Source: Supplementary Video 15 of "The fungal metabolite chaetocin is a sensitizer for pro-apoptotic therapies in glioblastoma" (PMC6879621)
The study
The authors screened drugs that act on chromatin modifiers in cultured human glioblastoma cells, picked out chaetocin, and test how cells respond to it alone or together with agents intended to trigger apoptosis: the ligands TRAIL and FasL, and the BH3 mimetics ABT263 and WEHI-539.

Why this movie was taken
It is one of a set of four (control, chaetocin, WEHI-539, both drugs). This one is the WEHI-539-only condition: U87MG cells given 1 µM WEHI-539, an inhibitor of the anti-apoptotic protein BclXL, without chaetocin. Single panel, greyscale transmitted light, no fluorescent marker; cells are seen by shape only. Inverted microscope, 10x air objective, 37 °C, 5% CO2. Imaging began right after drug addition, one frame every 5 min for 24 h (288 frames). No clock, label or scale bar is visible in the supplied frames.

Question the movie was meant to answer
How do the shape, behaviour and survival of U87MG cells change, if at all, during 24 h in WEHI-539 alone, for comparison with the other three conditions?

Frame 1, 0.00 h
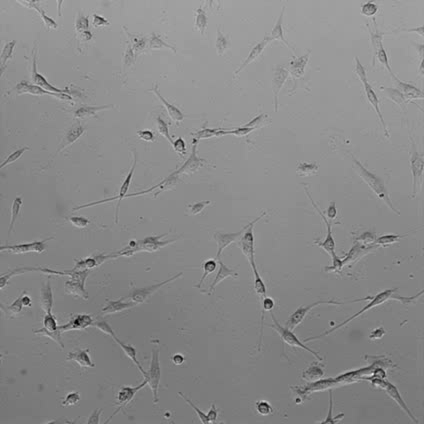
These are U87MG glioblastoma cells, a motile mesenchymal-like line that crawls on the dish by extending actin- and microtubule-supported processes, gripping the substrate through integrins and pulling the rear along. Their survival depends on the mitochondrial outer membrane staying intact: BclXL and its relative Mcl-1 hold BAX, BAK and the BH3-only activators in check. WEHI-539 fills the BH3-binding groove of BclXL, so the experiment asks whether these cells need BclXL by itself, or whether other guardians can cover for it. If enough BAX and BAK were freed, cytochrome c release and caspase activation should show as shrinkage, blebbing and detachment.

The drug has only just been added, so this frame is effectively the baseline. Most cells are spread and polarised, with spindle bodies drawn into one or two long processes, and several touch end to end or lie in strands, leaving much open substrate between them. A minority are compact and rounded, some still tethered by a thin process, as beside the triangular cells near the centre. Without a DNA or caspase marker, one frame cannot separate mitotic rounding, weak attachment and early death. The smallest dark spheres are probably dead cells or fragments that predate any drug effect, and so is the black, granular mass already sitting on a cell of the lower-left chain: either that cell is damaged or it carries a corpse.

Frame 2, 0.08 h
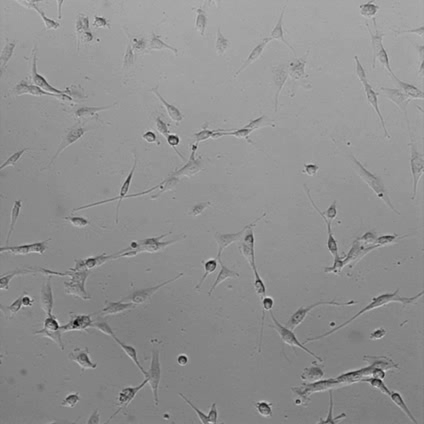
The cells are still crawling and remodelling their adhesions, with no general move toward death. Most keep their spindle bodies, long processes and end-to-end contacts, which fits how little time the drug has had: entering cells, displacing BH3 proteins from BclXL and activating caspases would normally take longer than five minutes.

A few cells change faster, by contraction. The isolated, ragged cell in the open area right of centre draws in its margin and becomes compact, leaving short spikes that are probably retraction fibres. Left of it, the cell at the end of a short chain rounds up while a thin tail still ties it to the substrate. Elsewhere a triangular cell pulls in its side projections and becomes a narrow spindle, and a long process in the lower right shortens. Actomyosin tension acting as adhesions release would explain all of these. The rounding could be motility, a response to handling or entry into mitosis; nothing here ties it to BclXL loss.

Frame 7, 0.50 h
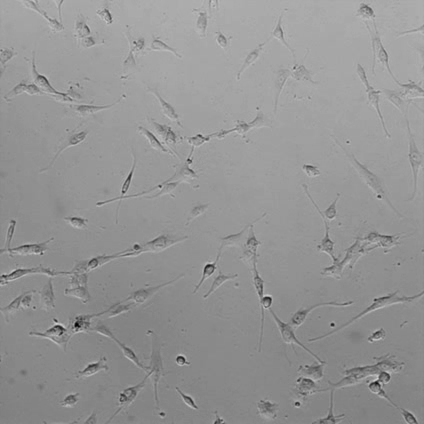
The cells remain motile, and several rounded ones are rebuilding adhesions rather than dying. The two compact cells just above the strand at upper centre flatten and elongate within about 10 to 15 minutes, and the rounded cell beside the triangular pair stretches into a spindle. Others in the lower left and near the bottom edge also spread. Renewed actin protrusion and integrin attachment would explain this, possibly after mitosis or recovery from handling; no division is visible here. Such recovery makes early apoptosis an unlikely cause of their rounding. The sphere at the lower end of the central chain stays compact, so its state is unresolved.

Contraction continues alongside spreading. The very long process left of centre shortens steadily from about 0.25 h, ending in a small knob, probably as its tip adhesions release and actomyosin reels it in. The intercellular bridge above it thins and becomes beaded. Half an hour of BclXL inhibition produces no general blebbing or detachment.

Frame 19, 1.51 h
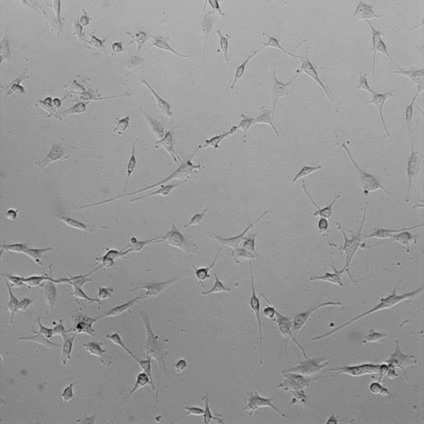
The U87MG cells keep cycling between contraction and spreading, so rounding alone still does not mark apoptosis. In the lower left, a spindle cell contracts into a spiky ball by about 0.8 to 1.0 h and flattens again by 1.3 h, and a neighbour near the edge follows a similar course. The ragged cell right of centre that contracted early is now an angular, spread cell, so its contraction was reversible. The long process left of centre has re-extended, probably through renewed protrusion at its tip.

In the upper-left strand, a cell rounds by about 1.0 h into a single large, smooth sphere and gives two smaller touching spheres between 1.42 and 1.51 h. One body becoming two within five minutes is cytokinesis rather than two neighbours rounding together. The V-shaped cluster on the right loosens into separate, branched cells as contacts release.

New rounding elsewhere and the persistent spheres remain unresolved, but there is no population-wide detachment after 1.5 h of BclXL inhibition. Other guardians, perhaps Mcl-1, may be covering.

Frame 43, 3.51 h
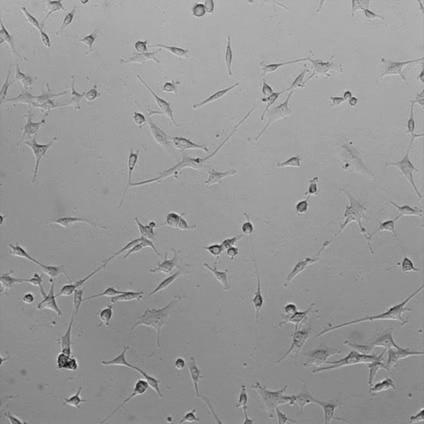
At 3.51 h most U87MG cells still adhere and crawl, while one damaged cell finishes collapsing. In the lower-left cluster, a flat cell that has carried a black, granular mass since the first frame draws up between 1.51 and 1.67 h into a dark ball and does not respread. It becomes lobed and ends as a dark, two-part clump against an elongated neighbour. Caspase-driven contraction and fragmentation would explain this, or a neighbour dragging a corpse into a ball. Because the dark mass was there before the drug could act, this case says little about BclXL.

Rounding elsewhere looks different. The paired spheres in the upper-left strand give way to spread cells by about 2.5 h, as expected of daughters. Above the right-hand cells, a rounded cell becomes two between 3.34 and 3.51 h, probably another division; at the top edge a large sphere merely lies beside an elongated neighbour.

The long cell left of centre redistributes its processes, shortening the lower-left one while a thin process extends toward the upper right. Its cytoskeleton and adhesions evidently still work, as in most neighbours.

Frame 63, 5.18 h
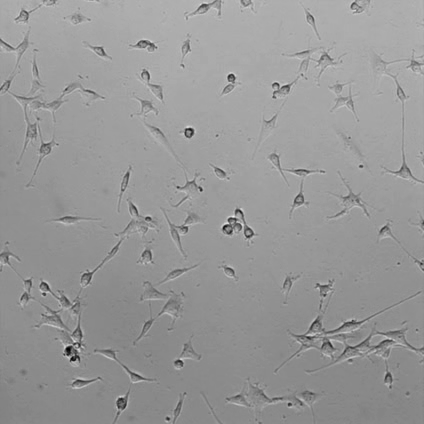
The U87MG cells still move and divide during BclXL inhibition. Below and left of centre, a large smooth sphere persists until 4.10 h, becomes two rounded bodies by 4.18 h, and gives way to spread cells beside its neighbour by 4.93 h. Cleavage followed by renewed adhesion explains this best. The rounded pair above the right-hand cells also spreads, favouring division over death.

Contraction remains reversible too: in the lower centre, a spindle cell beside a persistent sphere becomes a spiky ball by 4.10 h, then is flat again by 4.43 h. The long cell left of centre retracts its lower-left process first and the opposite one later, ending short and branched, probably as tip adhesions fail.

The lower-left clump stays dark and breaks into more pieces, supporting death there. Two newly compact cells at upper centre, one round since about 4.35 h, and the central cluster of rounded cells remain unresolved. Most cells evidently survive without full BclXL activity so far.

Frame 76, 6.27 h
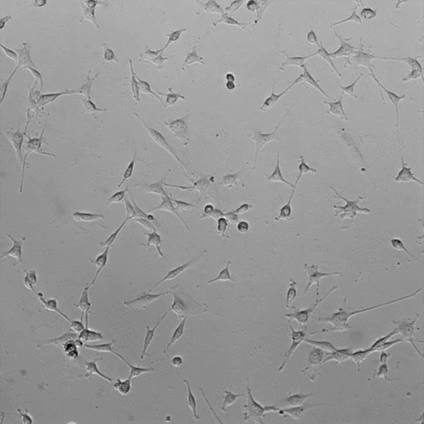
The U87MG cells keep rebuilding adhesions and dividing six hours into BclXL inhibition, and several doubtful round cells prove viable. Of the two compact cells at upper centre, the isolated one loosens by 5.35 h, spreads by about 5.7 h and ends broad and flat, so its rounding was not terminal. In the central cluster, one smooth sphere lengthens at 5.60 h and is two bodies by 5.69 to 5.77 h: cytokinesis, and its daughters are already putting out processes by 6.27 h. The cluster disperses around it, while a tethered cell on its right lets go of its process and becomes a smooth sphere at 6.19 to 6.27 h, as in mitotic entry. A small sphere at the end of the right-hand strand is replaced by an elongated cell, probably by respreading.

The other compact upper-centre cell stays round, and its spread neighbour contracts against it by about 5.7 h, leaving two dark, touching spheres. This pair arose without cleavage, so paired spheres alone are weak evidence for division. Reversible contraction or early death remains possible.

The lower-left clump never recovers, while cells around it remain adherent. Death still looks sporadic, consistent with other survival proteins covering for BclXL.

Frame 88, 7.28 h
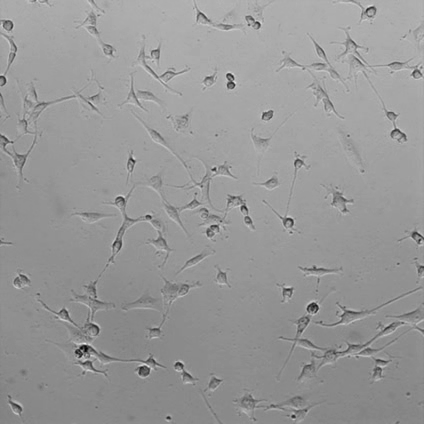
One U87MG cell now dies in a recognisably apoptotic way while its neighbours go on dividing. Above the right-hand strand, a spread cell with intact processes at 6.77 h has collapsed by 6.86 h into a ball covered in blebs, leaving one long retraction fibre, and over the next 20 minutes it condenses into a dark granular sphere. Collapse within five minutes with vigorous blebbing is what caspase-activated actomyosin produces, whereas the mitotic cells here round up smoothly.

Division continues. In the central cluster, the sphere that rounded at about 6.2 h is two joined bodies by 6.77 h and two slightly elongated cells by 7.28 h. The top-edge sphere becomes a pair by 6.94 h. At far right, the triangular cell rounds by 6.77 h, is drawn along its thin tether and is two bodies by 7.28 h. Mitochondrial apoptosis has evidently not overtaken these cells.

Not every pair is a division: near the bottom, a spindle cell crawls up to the isolated sphere, briefly rounds against it, then respreads. The touching upper-centre spheres stay dark and compact, and a large smooth sphere beside the lower-left clump by 6.77 h may be entering mitosis. Most cells stay adherent and motile.

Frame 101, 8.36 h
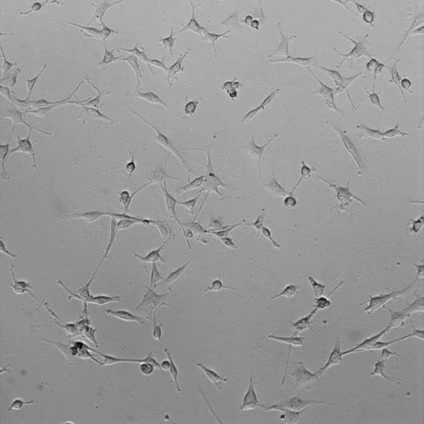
The U87MG cells continue to divide and re-adhere eight hours into BclXL inhibition. The far-right pair flattens from about 7.8 h into two spread cells end to end, as daughters do. The large sphere beside the lower-left clump appears as two by 7.44 h; its products stay compact and only begin to flatten at 8.36 h. The compact, ruffled cell right of upper centre opens from about 7.9 h into a long, waisted spindle, perhaps two daughters still joined.

The two dark upper-centre spheres stay compact. A motile neighbour crawls onto them by 7.86 h and rounds against them, so the added bodies there need not be apoptotic fragments.

New rounding continues: a tethered cell right of centre becomes a smooth sphere by 7.86 h, either mitotic or contracted. The dark ball above the right-hand strand never respreads; by 8.36 h an elongated neighbour has attached to it from above and its outline turns irregular, as expected of a corpse being touched or pulled. Widespread death is still absent, so BclXL alone seems dispensable for most cells so far.

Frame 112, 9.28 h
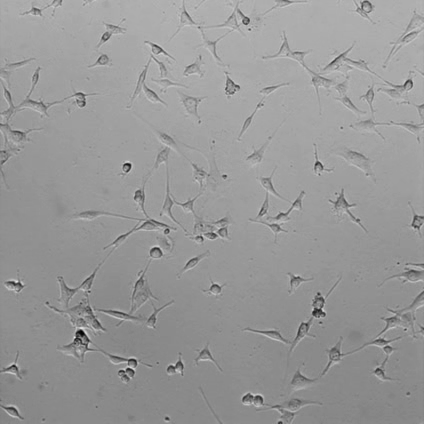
The U87MG cells are still completing mitosis nine hours into BclXL inhibition. The smooth sphere right of centre is a pair by 8.61 h and gives way to spread cells by about 9.0 h, so its rounding was mitotic rather than simple contraction. The waisted spindle right of upper centre draws apart into two cells joined by a thin, beaded bridge by 8.61 to 8.95 h, the look of late cytokinesis. Near the bottom edge, a triangular cell rounds from 8.45 h, stays spherical for about half an hour, then is two equal bodies by 9.20 h. Another cell, below the long strand left of centre, becomes a smooth sphere by 9.11 h and may be entering mitosis.

Death spreads above the right-hand strand. The dark ball stays condensed while the elongated cell attached to it blebs from about 9.03 h and turns granular by 9.28 h, so the stack of lobes there is two dying cells rather than one. At the lower-left chain, a dark granular cell that had been round for about two hours bulges at 8.86 h and breaks into three or four unequal bodies by 9.11 h, as its neighbour rounds against it. Fragmentation fits better than a normal two-way division.

The upper-centre clump forms a ragged, tapered body, probably as the neighbour respreads. Overall, loss remains sporadic.

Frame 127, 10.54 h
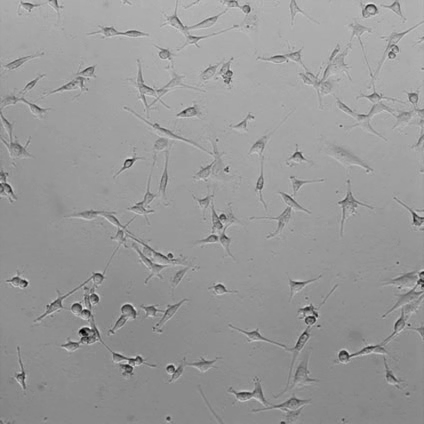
The U87MG cells are still passing through mitosis and re-adhering more than ten hours into BclXL inhibition. The sphere below the long strand left of centre becomes a pair by 9.70 h and two elongated cells by 10.37 h, while the bottom-edge pair also spreads. At the lower-left chain, the neighbour that rounded at about 9.1 h becomes two equal bodies by 9.70 h, still compact at 10.54 h; the lobed bodies beneath it turn dark and granular, so a division and a death lie side by side there.

Next to the first division, a broad cell draws in, loses its tether and is a large, smooth sphere by 9.87 h, probably entering mitosis. Smooth spheres also appear in the lower-left cluster by 10.29 to 10.37 h, their fate open. The isolated rounded cell left of centre draws out into a spindle again, so its rounding was reversible.

The dark lower-left and upper-centre clumps do not recover. Death remains sporadic, as expected if other guardians cover for BclXL.

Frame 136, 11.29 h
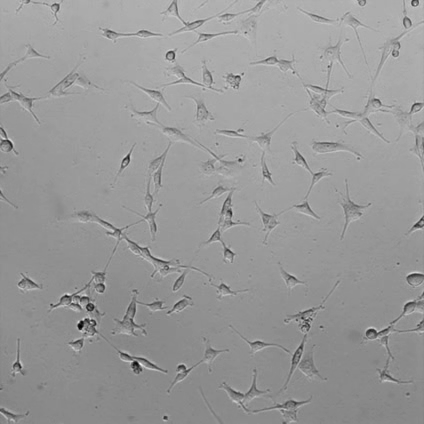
The U87MG cells still divide while blebbing becomes conspicuous in a few others. The large sphere beside the first division, below and left of centre, splits by 10.62 h, some 50 minutes after it was first seen rounded; its daughters bleb briefly and the group is spread again by 11.21 h. That is mitotic rounding, cytokinesis and rapid rebuilding of integrin adhesions. In the lower-left cluster, one of the smooth spheres also becomes two smaller bodies at 11.04 h, so that rounding was mitotic. The compact pair at the left gives way to a spread cell.

At upper centre, the tapered body stays elongated to 11.04 h, then collapses by 11.12 to 11.21 h into a ragged cluster of blebs. Its elongation was therefore not lasting recovery; apoptosis is again likely, with caspase-activated actomyosin contraction driving the blebs. A body beside the dark lower-left clump becomes lobed, and from 11.12 h a separate dark, granular sphere lies next to it, probably dying or dead.

The smooth ball in the lower-right group stays round and unblebbed, and a spindle at the right edge rounds up between 11.12 and 11.29 h; both may be in mitosis. Most cells stay attached and motile, so any BclXL-dependent death remains confined to a minority.

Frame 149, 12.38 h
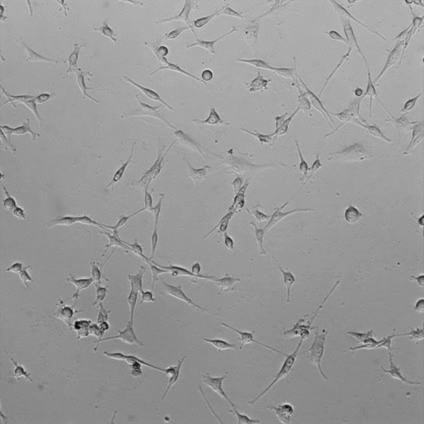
The U87MG cells keep dividing, and some blebbing turns out to belong to division rather than death. The smooth ball in the lower-right group, round since about 9.9 h, lengthens at 11.46 h, is a bubbly pair by 11.62 h and has become spread cells by about 12.2 h. In the lower-left cluster, a sphere first seen at 10.37 h is also a pair by 11.62 h, and most of the group are attached, spiky cells by about 12.2 h. Brief blebbing around cytokinesis is common in cultured cells, so blebs mark death here only when the cell also darkens and fails to respread. The dark clump beneath the lower-left group, with its granular companion, still does not recover.

The blebbing upper-centre body stays bubbly until about 12.2 h, then puts out short, irregular projections. Partial re-adhesion is possible, although an earlier elongation was followed by collapse.

New rounding continues: an upper-centre spindle becomes a smooth sphere by 11.96 h, the isolated star-shaped cell withdraws its long processes between 12.04 and 12.21 h, and a bottom-edge cell is a smooth ball over a crumpled neighbour by 12.04 h. Mitotic entry is likely, but cleavage is not yet visible. Halfway through, most cells still tolerate BclXL inhibition.

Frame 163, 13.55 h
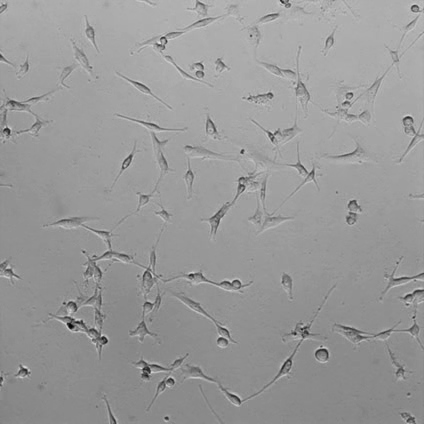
The U87MG cells keep entering and completing mitosis beyond 13 hours of BclXL inhibition. The upper-centre sphere becomes a pair by 12.96 h, and the formerly star-shaped cell by 13.13 h with brief blebbing of both daughters, each roughly an hour after rounding. In other cells Mcl-1 is lost when mitosis is greatly prolonged (PMC4868679); mitoses this short would not be expected to run it down far, so these cleavages do not test that limit, but they show that division does not require full BclXL activity.

More cells round quickly: a lower-centre spindle becomes a sphere within about five minutes at 12.46 h, the star-shaped cell at the strand's end by 12.88 h, and the broad lower-right cell between 13.13 and 13.55 h. Their smooth outlines favour mitotic entry, but none has clearly divided yet. The triangular central cell rounds only briefly, around 13.13 to 13.38 h, then respreads without cleavage, more like a transient actomyosin contraction.

The upper-centre blebbed body lengthens but stays studded and granular, so death remains likely there. The lower-left clump also stays dark. The rounded bottom-edge cell looks like two touching bodies at 12.46 h and then leaves view, its fate unknown.

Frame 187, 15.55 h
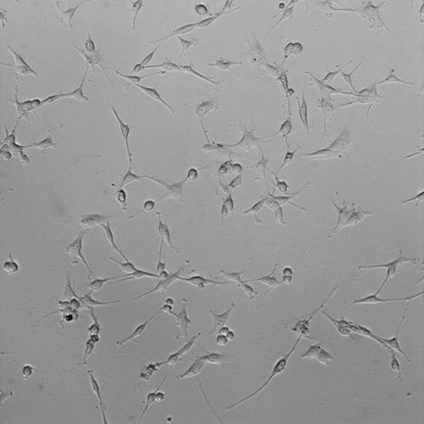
The U87MG cells are still completing division 15 hours into BclXL inhibition. The large lower-right sphere cleaves by 14.13 h, less than an hour after rounding, and becomes flattened cells by 15.55 h. To its upper left, an isolated spindle rounds by 14.05 h and is a pair by 15.05 h. A tethered sphere left of centre, round since about 14.2 h and left behind by its neighbours, cleaves by 15.30 h. The daughter pairs at upper centre and right also re-adhere by about 14.2 h, so cytokinesis and integrin attachment keep working.

One cell is out of step: the lower-centre sphere that rounded at 12.46 h is still round and uncleaved three hours later, while a neighbour rounds against it at 14.13 h and itself divides by 15.39 h. Delayed mitosis or weak attachment could hold it.

The studded upper-centre body sends out projections, shifts toward the neighbouring strand from 14.55 h and stretches along it. My leaning toward death there was too strong: active crawling is possible, though neighbours could be pulling a dying cell. In the central cluster, a granular cell swells into bubbly lobes beside a smooth sphere, probably dying. The lower-left clump stays dark, and the group near the bottom turns ragged and granular. Suspected deaths remain a minority.

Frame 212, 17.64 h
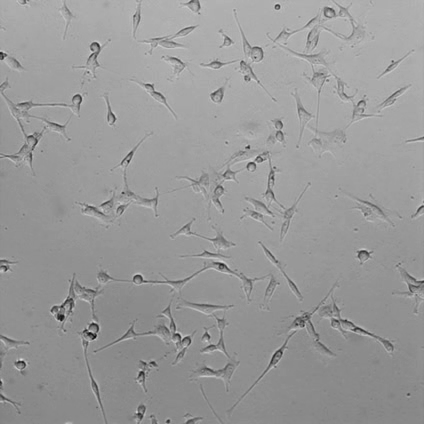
The U87MG cells are still dividing nearly 18 hours into BclXL inhibition, and even a long-delayed rounding ends in division. The lower-centre sphere that rounded at 12.46 h finally lengthens at 16.56 h and is two small, blebbing bodies by 16.64 h, about four hours later; by 17.64 h cells in its place are spreading. If it was in mitosis all that time, it outlasted a delay that can drain Mcl-1 in other cells (PMC4868679).

Ordinary divisions continue around it. The tethered cell in the chain right of centre becomes a smooth sphere by 16.39 h and two bodies by 16.98 h, and a cell at the right-hand strand junction rounds by 15.80 h and is paired by 16.72 h. Two spheres left of centre, each linked to a neighbour by a thin tether, cleave at about 15.97 and 16.39 h, and the second pair's likely daughters are spread by 17.64 h. The daughters of the tethered cell that divided at 15.30 h have flattened by about 16.1 h. Adhesion and cytoskeletal rebuilding after cytokinesis therefore still work.

The broad star-shaped central cell withdraws its processes and flattens until little but its oval nucleus is visible, so it has become extremely thin rather than lysed. The bubbly central cell loses its distinct lobes among its neighbours, leaving its death uncertain. The lower-left clump stays dark. Suspected death remains confined to a minority.

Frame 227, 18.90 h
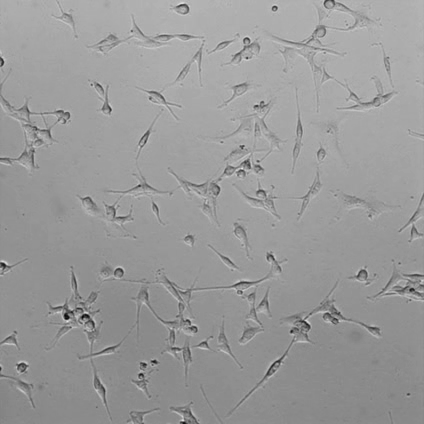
The U87MG cells still complete mitosis almost 19 hours into BclXL inhibition. At upper left, a spread cell crawls away from an attached smooth sphere, which becomes a pair by 18.23 h and re-adheres by 18.90 h. The tethered sphere below it forms adjoining bodies by about 18.56 h, and a sphere below and left of centre does so by 18.90 h. At upper centre, a broad cell rounds by 17.48 h into a large sphere holding a dark inclusion and is two bodies by 18.15 h; its daughters are flattening by 18.82 h. Cytokinesis is likely in all four.

The extremely thin central cell contracts slightly into a broad cell with visible margins and processes by about 18.40 h. The chain sphere left of centre slides along its tether to its neighbour without cleaving, probably drawn by actomyosin tension.

The two dark lower-left clumps are brought together as attached neighbours rearrange, while the ragged group near the bottom separates into small dark bodies, consistent with apoptotic fragments. At upper centre, a lumpy spindle, probably the studded body that had stretched along the strand, contracts from about 17.6 to 18.1 h and ends as a bubbly knot among spread neighbours, probably dying; the rounded cell near it respreads by 18.65 h. New round cells in the lower-right strand remain unresolved. Suspected death is still patchy.

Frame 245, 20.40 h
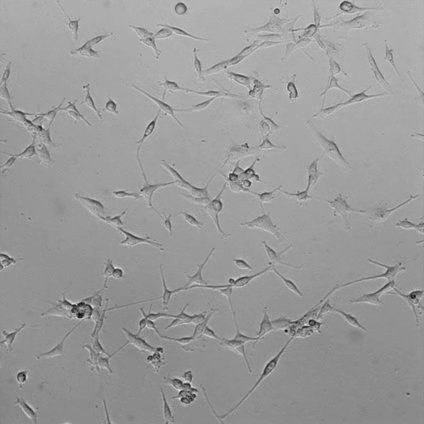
The U87MG cells keep rebuilding adhesions past 20 hours of BclXL inhibition, while dying cells probably collect into a few clumps. Below and left of centre, the paired rounded cells loosen from about 19.15 h and join a mesh of thin, spread cells by 20.15 h, as expected of daughters regaining integrin grip. The very thin central cell flattens again until little more than its nucleus shows at 20.40 h, so its thinning is reversible spreading. A small isolated cell left of centre rounds and elongates repeatedly without cleaving, which fits reversible actomyosin contraction.

The sphere at the chain's end, round since about 17.2 h, stays round throughout while its neighbour spreads, so mitotic delay or weak attachment remains possible. The lower-left clump packs tighter, and fragments near the bottom gather against an attached spindle. A bubbly mass moves in from the bottom edge, probably dragged by its attached neighbours. The central cluster draws together and gains granular lobes, so some death is likely there, but most cells remain viable.

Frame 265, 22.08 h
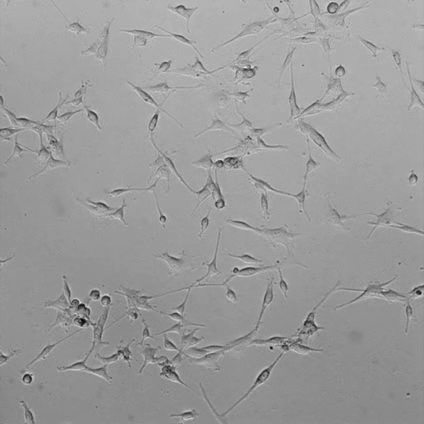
The U87MG cells still crawl, divide and re-adhere at 22 hours, and contraction stays reversible. The small spindle at the centre rounds to a sphere by 20.99 h and elongates again by 22.08 h without cleaving, as actomyosin tension and renewed adhesion would produce. The last cell of the strand left of centre breaks away by 21.24 h, crawls clear and flattens into a broad, ragged cell. The large top-edge sphere becomes two smaller touching ones by 20.82 to 20.99 h, partly out of view, and the group flattens from 21.66 h, so this was probably a division.

The chain-end sphere does not divide and has now been round for nearly five hours; its neighbour rounds beside it by 21.83 h, making a pair without cleavage. A new upper-right sphere may be entering mitosis.

The lower-left clump, which I described as packing tighter, loosens into dark and smooth spheres, probably dead cells with rounded neighbours. The bottom bubbly mass is drawn upward and ends against an attached cell, while the lower-right lobes become less distinct among stretched cells, leaving death there uncertain. Most cells still tolerate BclXL inhibition.

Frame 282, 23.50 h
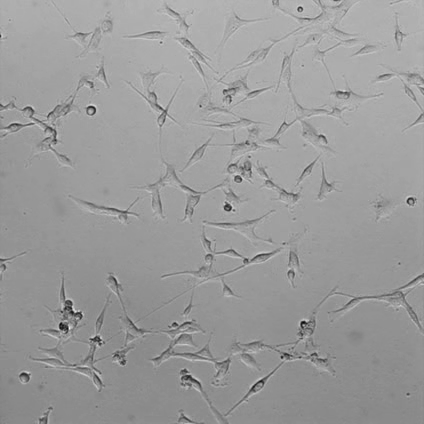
At 23.5 h most U87MG cells remain spread and motile, but two further deaths look likely. The sphere tipping the central cell breaks into blebs by 22.16 h, darkens within about 20 minutes, then condenses by 22.75 h into a dark ball with small blebs that never respreads. The chain-end sphere, round for more than five hours, slides down an elongated neighbour, turns granular by 22.66 h and ends ragged; its companion is drawn into the lower-left clump. If it was held in mitosis, death after so long a delay is what falling Mcl-1 would favour when BclXL is also blocked, but failed attachment could do the same. Caspase-driven contraction and fragmentation would explain both deaths, though shape alone cannot separate BclXL loss from background death.

The upper-right sphere divides: it is a single ball at 22.58 h, two bodies by 22.75 to 22.91 h, and flat by 23.25 h. Rounding is also reversible without cleavage: a second small spindle, left of the one that rounded earlier, becomes spherical by 22.41 h and respreads by 23.00 h. The broad cell that left the strand repolarises into a long spindle and reaches neighbours, showing working actin and adhesions. A left-hand strand cell draws in from 22.75 h and is spherical by 23.25 h, perhaps entering mitosis. Survival of most cells fits backup protection, possibly by Mcl-1.

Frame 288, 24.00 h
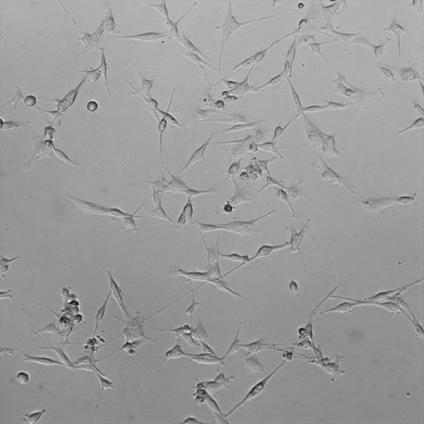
At 24 h the U87MG population is still adherent and remodelling its contacts, so BclXL inhibition alone has not caused general cell death in this field. The far-right sphere elongates by about 23.83 h and joins its thin, flat neighbour, and the sphere in the central chain spreads by 23.75 h; both were viable. Near the bottom, a cell contracts into a ruffled, round body by 23.67 h, then respreads toward the bubbly mass, as actin protrusion and new adhesions would allow. The left-hand sphere, fully round since about 23.25 h, has not yet cleaved, so mitosis there is unproven. A small oval body is left behind as its spindle neighbour pulls away, its fate open.

The dark central ball does not recover, and the granules beside the lower-left clump loosen into separate bodies, consistent with apoptotic fragmentation. Sporadic death amid continued division and motility fits backup guardians. Mcl-1 is the likeliest: in other work on U87 cells, WEHI-539 with a drug that lowers Mcl-1 killed more cells than either agent alone (PMC7464325). This movie cannot confirm target engagement.

